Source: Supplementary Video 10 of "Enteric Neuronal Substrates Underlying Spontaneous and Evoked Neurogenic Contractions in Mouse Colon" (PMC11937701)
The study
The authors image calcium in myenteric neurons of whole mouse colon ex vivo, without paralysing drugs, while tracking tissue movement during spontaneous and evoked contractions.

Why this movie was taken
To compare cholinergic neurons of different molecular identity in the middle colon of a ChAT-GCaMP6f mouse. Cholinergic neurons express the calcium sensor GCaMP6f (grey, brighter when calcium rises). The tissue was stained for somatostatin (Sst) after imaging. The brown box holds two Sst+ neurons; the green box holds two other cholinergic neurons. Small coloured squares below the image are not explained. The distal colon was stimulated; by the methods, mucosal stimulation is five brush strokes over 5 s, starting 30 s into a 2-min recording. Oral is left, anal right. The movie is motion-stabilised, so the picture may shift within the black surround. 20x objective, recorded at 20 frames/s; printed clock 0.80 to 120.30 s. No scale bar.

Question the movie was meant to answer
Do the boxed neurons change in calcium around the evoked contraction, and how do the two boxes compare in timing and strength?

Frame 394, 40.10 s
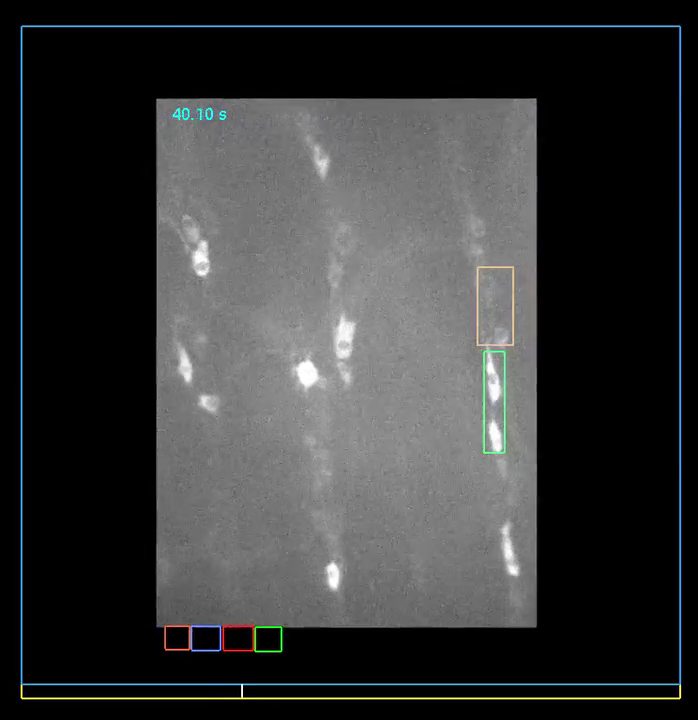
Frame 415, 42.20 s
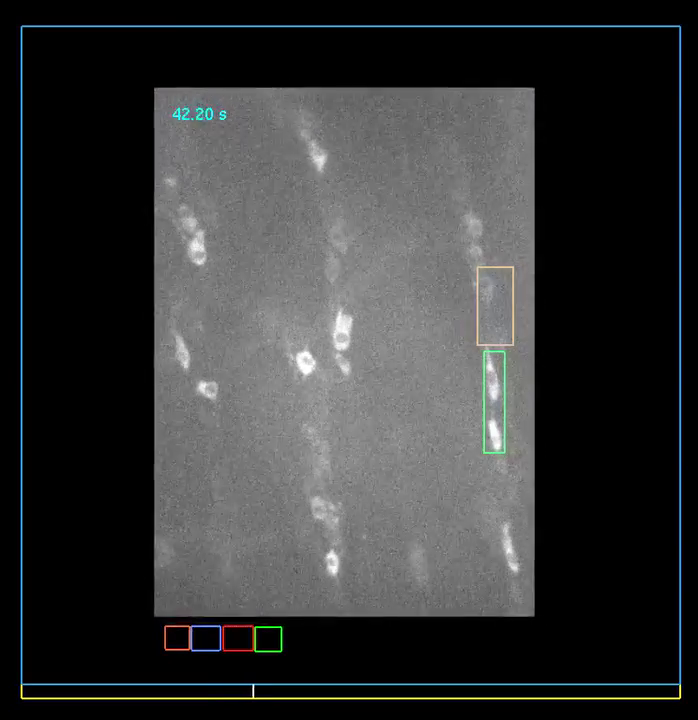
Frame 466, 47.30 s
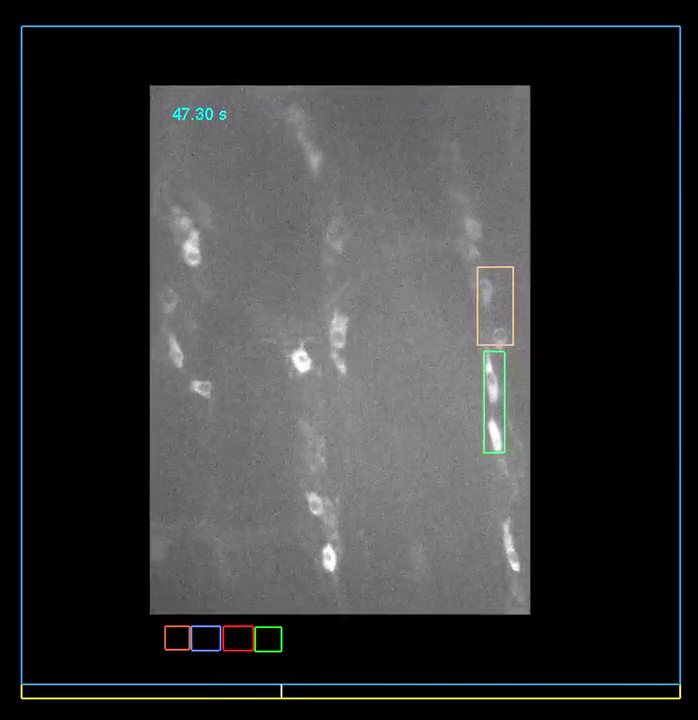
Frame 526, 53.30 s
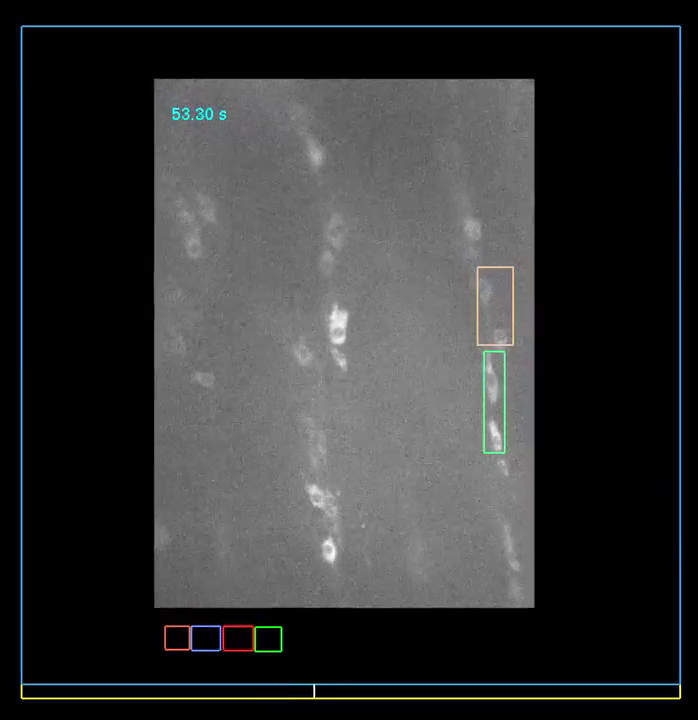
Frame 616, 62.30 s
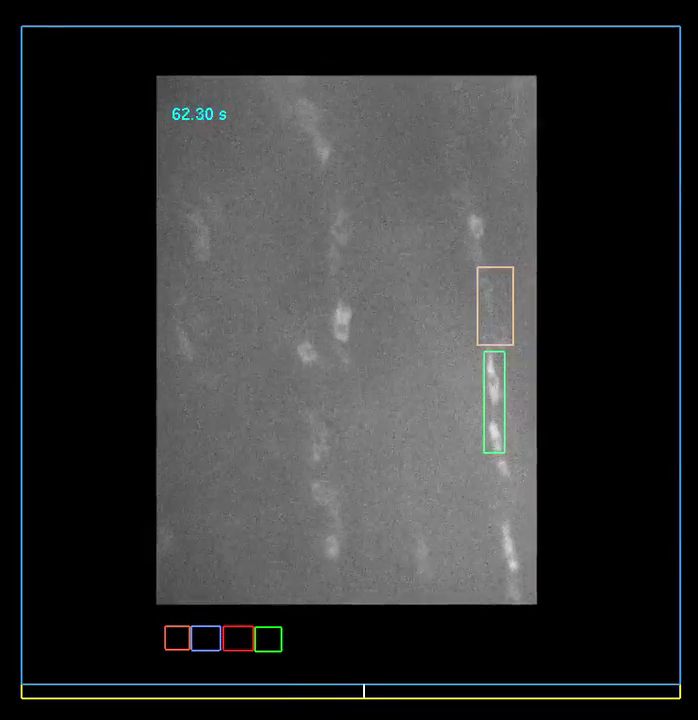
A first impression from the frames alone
Near-simultaneous shutdown of the burst while the wall is stretched lengthwise and still contracted. Frames: oral-side somata, the large neuron, the other cholinergic pair, the elongated cell beyond it and one Sst+ cell lose much of their signal within about 51-52 s, after roughly 14 s of firing and uneven recruitment. The early responder follows about a second later, and one middle-row soma does not take part. So the end is much more synchronous than the beginning. Established knowledge: lengthwise elongation of the colon can engage nitrergic inhibition of enteric activity in other preparations. Inference: as the rows have spread by about 5-7%, elongation-activated inhibition could end the burst. Loss of ascending drive would look the same.

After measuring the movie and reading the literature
Half the gut neurons fade nearly together
In one brush-evoked contraction of the mouse colon, 9 of 15 tracked nerve cells lost most of their calcium signal around the same second or two while the wall was still contracted, but 6 of 15 faded later or did not take part, and no test here shows that wall stretch was the cause.

The proposed cause, lengthwise stretch switching the neurons off, is untested here: it needs pinning or nitric oxide block with off-times, and neither can be run on these files. The claim that the end is much more synchronous than the start came out against: over 15 cells the off-times have the larger SD in 6 of 6 settings.

What is seen is narrower. When the distal mucosa is brushed, cholinergic neurons of the middle colon fire through the contraction that follows. I followed 15 responding somata. The steepest common fall is at 51.2-52.1 s; 14/15 decline at 51.5 s. Nine of 15 lose over half their signal around it: five oral-side somata, the large neuron, the green-box pair and the elongated cell. Six do not: the larger soma and the small cell below it, the late middle-row cell, the early responder, the one measurable Sst+ cell and the top cell. Seven of 15 make a sustained drop within 1.5 s. The ending is staged: 10/15 cells dip and recover at 46.1 s, and more fall at 53.6 and 54.5 s.

In the middle row this is not focus: the large neuron fades beside a soma that stays sharp. The other rows lack such a control. Three of 15 cells are clipped at display white, but unclipped cells step too.

Half the cells stepping together was seen in 0 of 4 other cholinergic movies (5/13, 3/13, 3/13, 6/16 cells). Those fields move more, so absence is weak evidence, but it lowers my confidence that the step is a rule.

The rows do spread by 7%, and circular shortening deepens until about 58 s, so most firing falls before the wall relaxes. Yet 4-5% of spread was present at 40-42 s during strong firing, and strain was flat for 3 s before the step. In 3 of 4 other movies bursts ended without lengthwise stretch by a rough fit; in mmc2 the fit did show elongation as cells turned off. The source paper finds that 5-10% imposed stretch evokes contractions, and motor complexes begin and end in paralysed muscle. Another paper finds oral elongation inhibitory.

The simplest inference is weakening of shared drive with some cells persisting. Fig 10B already shows this field and pooled traces that fall before movement reaches its minimum near 62 s; Fig 4C implies staggered starts and similar ends. Only the per-cell off-times and strain of one event are added. Off-times from the authors' raw recordings, with and without movement, would settle it.

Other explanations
1. Elongation-activated (nitrergic) inhibition ends the burst: about 10%. Needed tests (pinning, NO synthase block with off-times) cannot be run. FOR: elongation is maximal at 48-52 s; in mmc2 the horizontal fit goes from about -15% at 22 s to +4% at 31 s while cells turn off, although that fit is rough and affected by focus; PMC4639702 reports that oral elongation inhibits motor complexes and suppresses some neurons. AGAINST: 4-5% was already present during strong firing at 40-42 s and strain was flat for about 3 s before the step; in 3 of 4 other movies (mmc3, mmc4, mmc5) bursts end with horizontal strain between about +0.1 and -3% of late rest (rough fit); imposed 5-10% stretch evokes contractions; motor complexes start and stop with muscle paralysed. Fig 9 L-NNA raised frequency without changing proximal amplitude or propagation, but off-times were not reported, so NO is not excluded.
2. Loss of ascending drive specifically: a form of the best explanation, not separable in one field.
3. Chance alignment of independent, oscillating offsets: about 25%. FOR: one event, 46.1 s dip, 0 of 4 repeats. AGAINST: 14/15 cells fall together at 51.5 s.
4. Focus or motion artefact: about 5%; the middle row argues against it, the other rows lack a matched control.
5. Clipping: contributes in 3/15 cells, cannot make the step in unclipped ones.

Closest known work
Nearest: PMC11937701 (source, opened): same field and pooled decline before movement ends. What is left as new is only the per-cell off-times and wall strain in this one event.
PMC4639702 (opened, passages): GCaMP3 myenteric imaging in mouse colon; anal stimuli give a synchronised prolonged burst, oral elongation suppresses some cells. Differs: imposed elongation, not burst ending during the gut's own contraction.
PMC7418536 (opened, passages): synchronised ~2 Hz viscerofugal and sympathetic bursts in motor complexes of finite duration, including paralysed muscle. Differs: nerve recordings, no per-cell ending.
PMC3796268 (opened, passages): NOS block raises complex frequency; nNOS knockout does not differ in frequency. Off-time not tested.
PMC8355373 (opened, search for termination terms gave no match): long-range ~2 Hz coherence, from its abstract.
PMC12487589 (opened, passages): glial S100B sustains motor complexes and shapes cholinergic synchrony; not burst end.
Spencer 2005 and Heredia 2010 met only as citations in PMC4639702; not opened.

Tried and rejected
Focus jump (middle row only); repeated frames; frame-wide background drop. An apparent mass switch-off at 25.5 s in mmc2 came from cells leaving the field and was removed by an in-frame criterion; edge-locked tracks in mmc4 were largely excluded the same way, though the exclusion may be imperfect. One multi-movie script returned nothing and was rewritten. 'Ends tighter than starts' was tested in six settings and rejected. The top cell counted as stepping in a check but not in a check and is treated as not stepping. Searches found no closer openly readable paper. With the call limit reached, Figs 5 and 6 were not opened as pictures and no further test was run.

